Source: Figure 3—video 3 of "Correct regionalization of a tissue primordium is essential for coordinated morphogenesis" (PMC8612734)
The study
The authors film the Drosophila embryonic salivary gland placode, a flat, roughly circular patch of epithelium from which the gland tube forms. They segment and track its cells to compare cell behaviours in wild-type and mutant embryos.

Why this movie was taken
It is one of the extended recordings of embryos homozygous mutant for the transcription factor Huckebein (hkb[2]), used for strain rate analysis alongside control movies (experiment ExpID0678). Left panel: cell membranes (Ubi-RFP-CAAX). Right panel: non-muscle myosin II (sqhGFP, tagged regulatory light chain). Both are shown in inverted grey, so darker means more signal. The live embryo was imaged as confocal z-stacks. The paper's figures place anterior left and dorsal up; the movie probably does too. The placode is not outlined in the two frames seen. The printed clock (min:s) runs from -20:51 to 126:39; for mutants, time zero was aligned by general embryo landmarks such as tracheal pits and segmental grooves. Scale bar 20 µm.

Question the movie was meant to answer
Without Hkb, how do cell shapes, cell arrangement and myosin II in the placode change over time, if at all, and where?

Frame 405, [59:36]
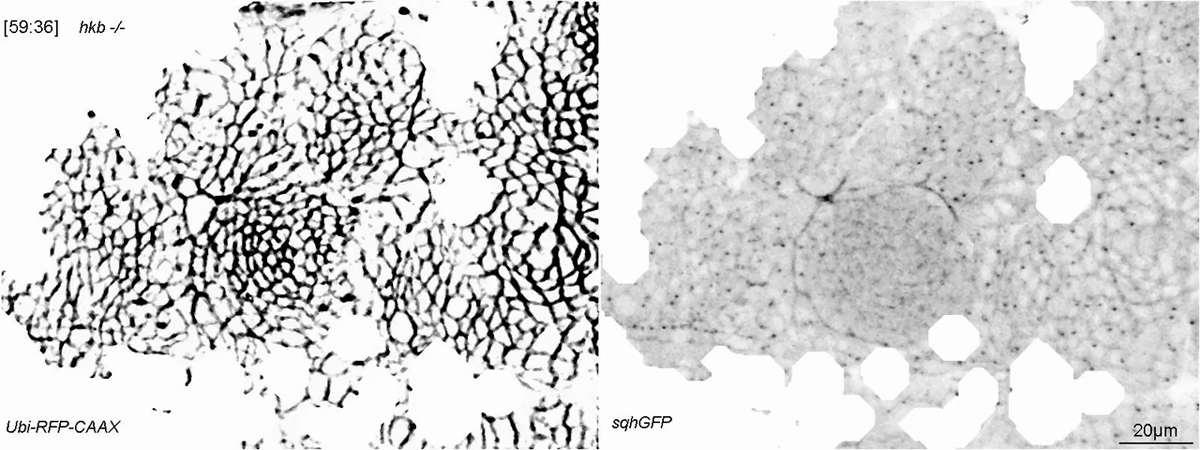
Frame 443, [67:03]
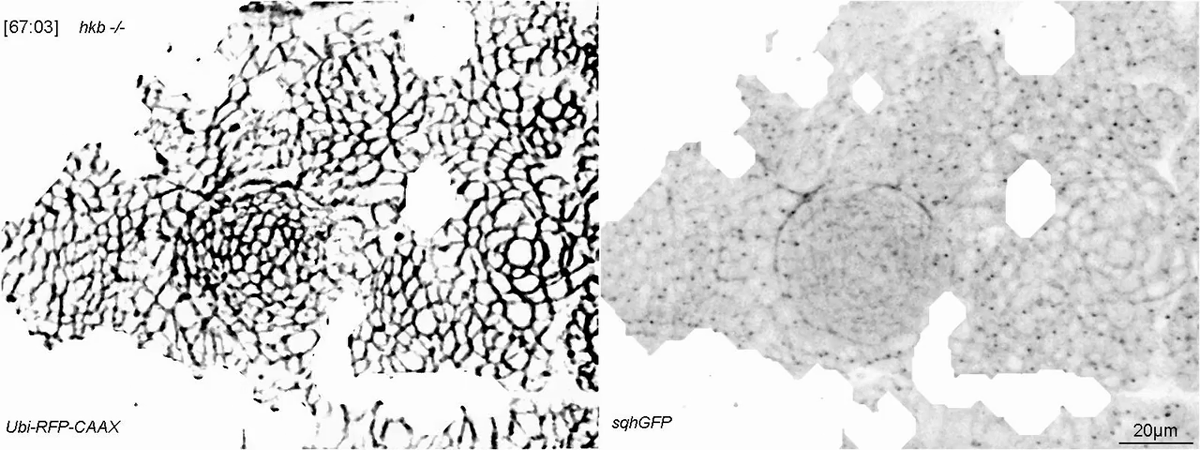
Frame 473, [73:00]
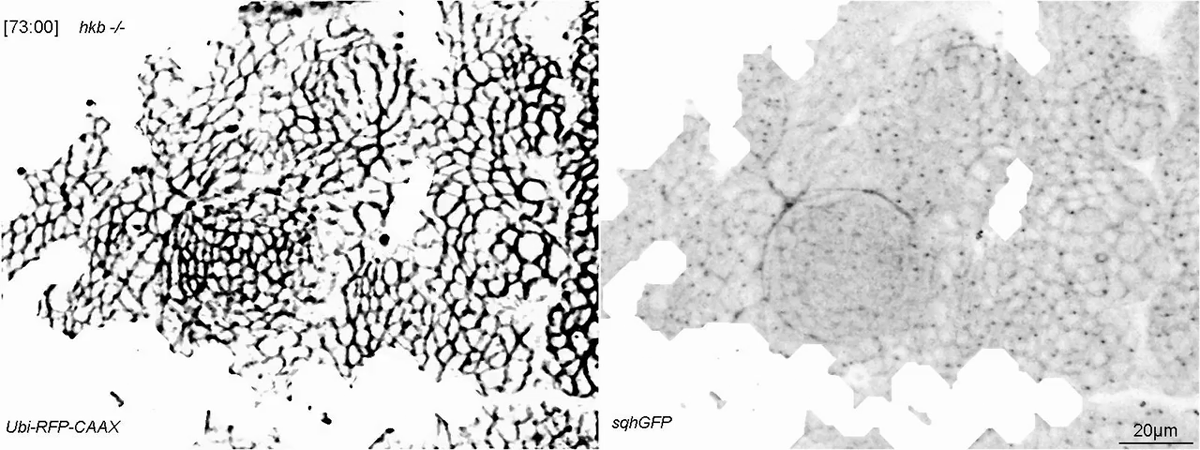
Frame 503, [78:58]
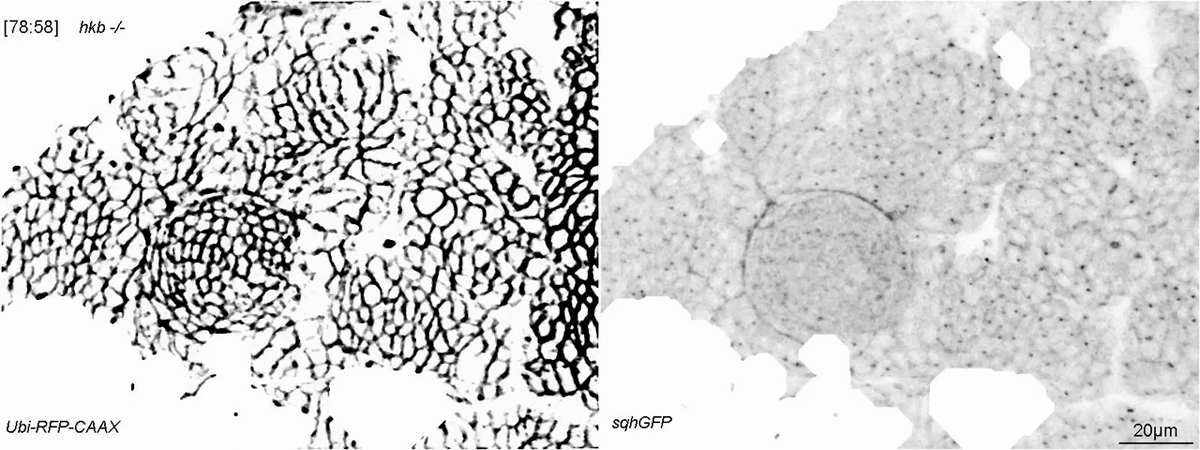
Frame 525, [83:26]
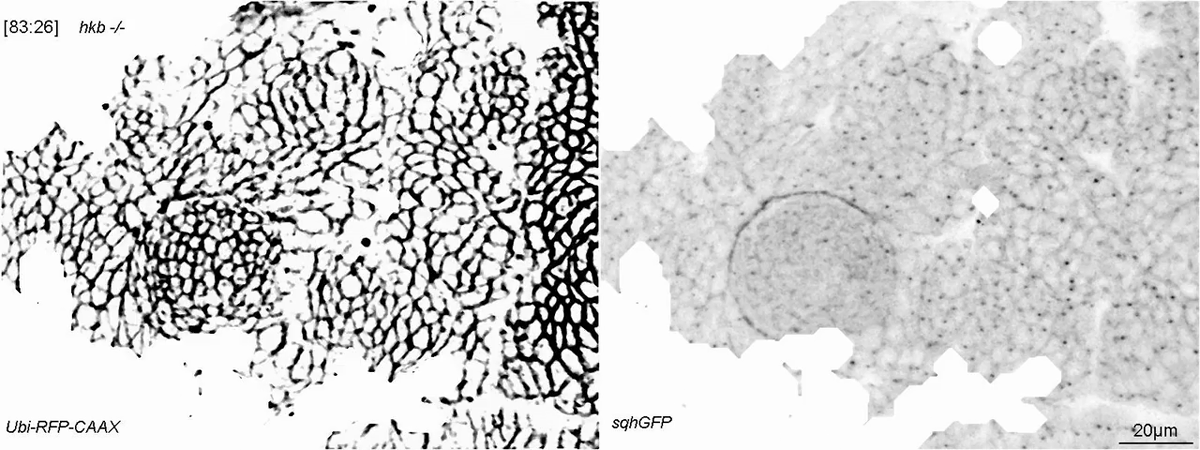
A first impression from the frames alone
Ring closure has two phases: slow narrowing, then an abrupt switch to about 1 µm per minute. Seen: the ring narrows from about 49 to 43 µm over 60 to 88 min, then from about 43 to 15 µm by 126:39, near 1 µm per minute for much of that phase. The switch coincides with the moat, while cable myosin is not visibly stronger. Inference: a geometric change such as buckling, rather than a rise in boundary myosin, may release fast closure. Shear from surrounding tissue or dipping of the rim below the imaged layer could contribute.

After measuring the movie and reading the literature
Mutant gland ring closes slowly, then speeds up
In one of one fly embryo filmed late enough, lacking the gene huckebein, the myosin-bordered ring around the future salivary gland narrows slowly and then about two to five times faster while a groove opens inside it, and its myosin had already begun to brighten; the cause was not tested.

This rests on one embryo. The salivary gland placode of this huckebein mutant does not form the usual corner pit but stays as a round patch bordered by a myosin cable, then goes in late. The first reader saw the ring close in two phases and suggested that a geometric change, not more boundary myosin, triggers the fast one. The tests that would settle the cause, rim depth and cable cutting, cannot be run on a flat projection.

The speed-up is there. Over 59 time points the break falls at 83 min (95% 79-87.5), from 0.19 to 0.66 µm/min, and area breaks at the same time. Across three measures and four time windows the break lies at 82-88 min in 12 of 12, with a speed ratio of 2.0-5.3. Abruptness is weaker: a smooth quadratic is rejected at 0.05 in only 7 of 12, and a quartic fits better in 2. A rate near 1 µm/min holds for about 88-100 min in one tracker, and 88-94 in the other.

The claim that the cable does not strengthen is wrong. Cable brightness above surrounding tissue rises from 54 to 69 units between 58-76 and 83-92 min although other signal fades; local band sums rise about 40% while a control ring outside falls. The rise is gradual and patchy: dorsal from about 71 min, posterior not until after the break. From about 94 min the cable weakens while narrowing continues, so its level does not simply set speed.

Around the break, cells in the ring fall from 127 at 85 min to 62 at 94 min with little change in core apical area, and a moat opens from about 88 min, slightly after the fitted break. Tissue outside is drawn in and becomes radially stretched, against outside squeezing. My inference, at about 55%, is a fold at the rim by which peripheral cells leave the surface, with the cable perhaps helping. Buckling is not shown, and a rolling rim could bias diameter and brightness.

Replication was impossible: the second mutant movie ends before any moat and could not be tracked reliably; two controls make eccentric pits.

The paper shows this moat and calls it a crescent of subduction, but analysed this movie only to about 45 min and its strain plots stop near 60. The wild-type cable is already known to shorten as the gland invaginates, and slow-then-fast folding is known elsewhere. What remains is a modest kinetic description.

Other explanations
1. Buckling releases fast closure WITHOUT a rise in boundary myosin (first reader). For: cable signal falls after 94 min while narrowing continues. Against: cable myosin rises before and across the break, though gradually and not as the step named in the refuter; the moat is not earlier than the break. About 15%.
2. Purse-string: cable myosin sets the speed. For: rise begins before the break. Against: band sum times perimeter falls from 37,300 (82-88) to 16,300 (100-106) while diameter still falls at about 0.6 µm/min; posterior arc does not rise first. About 12%.
3. Projection or focus: the rim rolls under, so the imaged ring is not the true boundary, and overlap brightens the cable. For: single 2D projection; the moat is signal missing from the layer. Against: tissue outside really moves in and stretches. As main cause about 10%; as a bias on speed and brightness, quite possible.
4. Squeezing or shear by head tissue. Against: neighbours are stretched radially, not flattened along the ring. About 3%.
5. Tracking error or smooth acceleration. Early frames show two candidate lines; a quartic wins in 2 of 12 fits and the quadratic null is not rejected at 0.05 in 5 of 12. Sharp switch is therefore not proven; acceleration is. About 5% that no real speed-up exists.

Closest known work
Nearest: PMC3562440 (opened in part): the wild-type placode cable shortens in parallel with invagination, is under tension by laser cut, and surrounding epidermis is drawn in. Same: cable ring closing and neighbours drawn in. Differs: wild type, eccentric pit; no two-phase speed in the passages read. Left as new: the speed-up and its order relative to cable brightness and moat in one hkb embryo.
PMC5338918 (opened in part): the supracellular cable contributes to gland invagination when apical constriction is defective. Similar mechanism; not hkb; no closure speed in passages read.
PMC10869137 (opened in part): hkb mutants have a wide central pit, cell death and division, and a misshapen cable, in fixed tissue. Same gene; no closure dynamics in passages read. Cell death is a possible further cause of cell loss that I did not test.
PMC6707767 (opened in part): tracheal placode, centripetal pressure and myosin cables, then mitosis-triggered buckling that accelerates invagination. Same kind of acceleration; other tissue and trigger.
PMC8896829 (opened in part): ventral furrow, slow priming then fast folding that no longer needs myosin. Same kind of transition; other tissue.
PMC9081377, PMC9187723, PMC4309897, PMC13630385: seen only in search results, not opened.

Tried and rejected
Tracker A: early frames can jump between two lines and the ventral arc is masked, so tracker B was run: same timing, weaker contrast, and it over-reads the last frames (20 v 14.5 µm). Two-break fits gave no BIC gain. Break tested against smooth curves in 12 measure-window pairs: not significant at 0.05 in 5, and a quartic wins in 2. Cable break times vary with arc and measure from 69 to 90 min, and the posterior arc does not rise before the break, so no exact lead time is claimed. Video 4: automated tracking failed, scatter 35-46 µm; an earlier by-eye slope is withdrawn. Its brightened view was blank, repeated without gain. Cell counts are watershed counts on a thresholded channel, useful only relatively. PIV speeds are slower than the ring itself because patches average over tissue; used for direction and trend only.

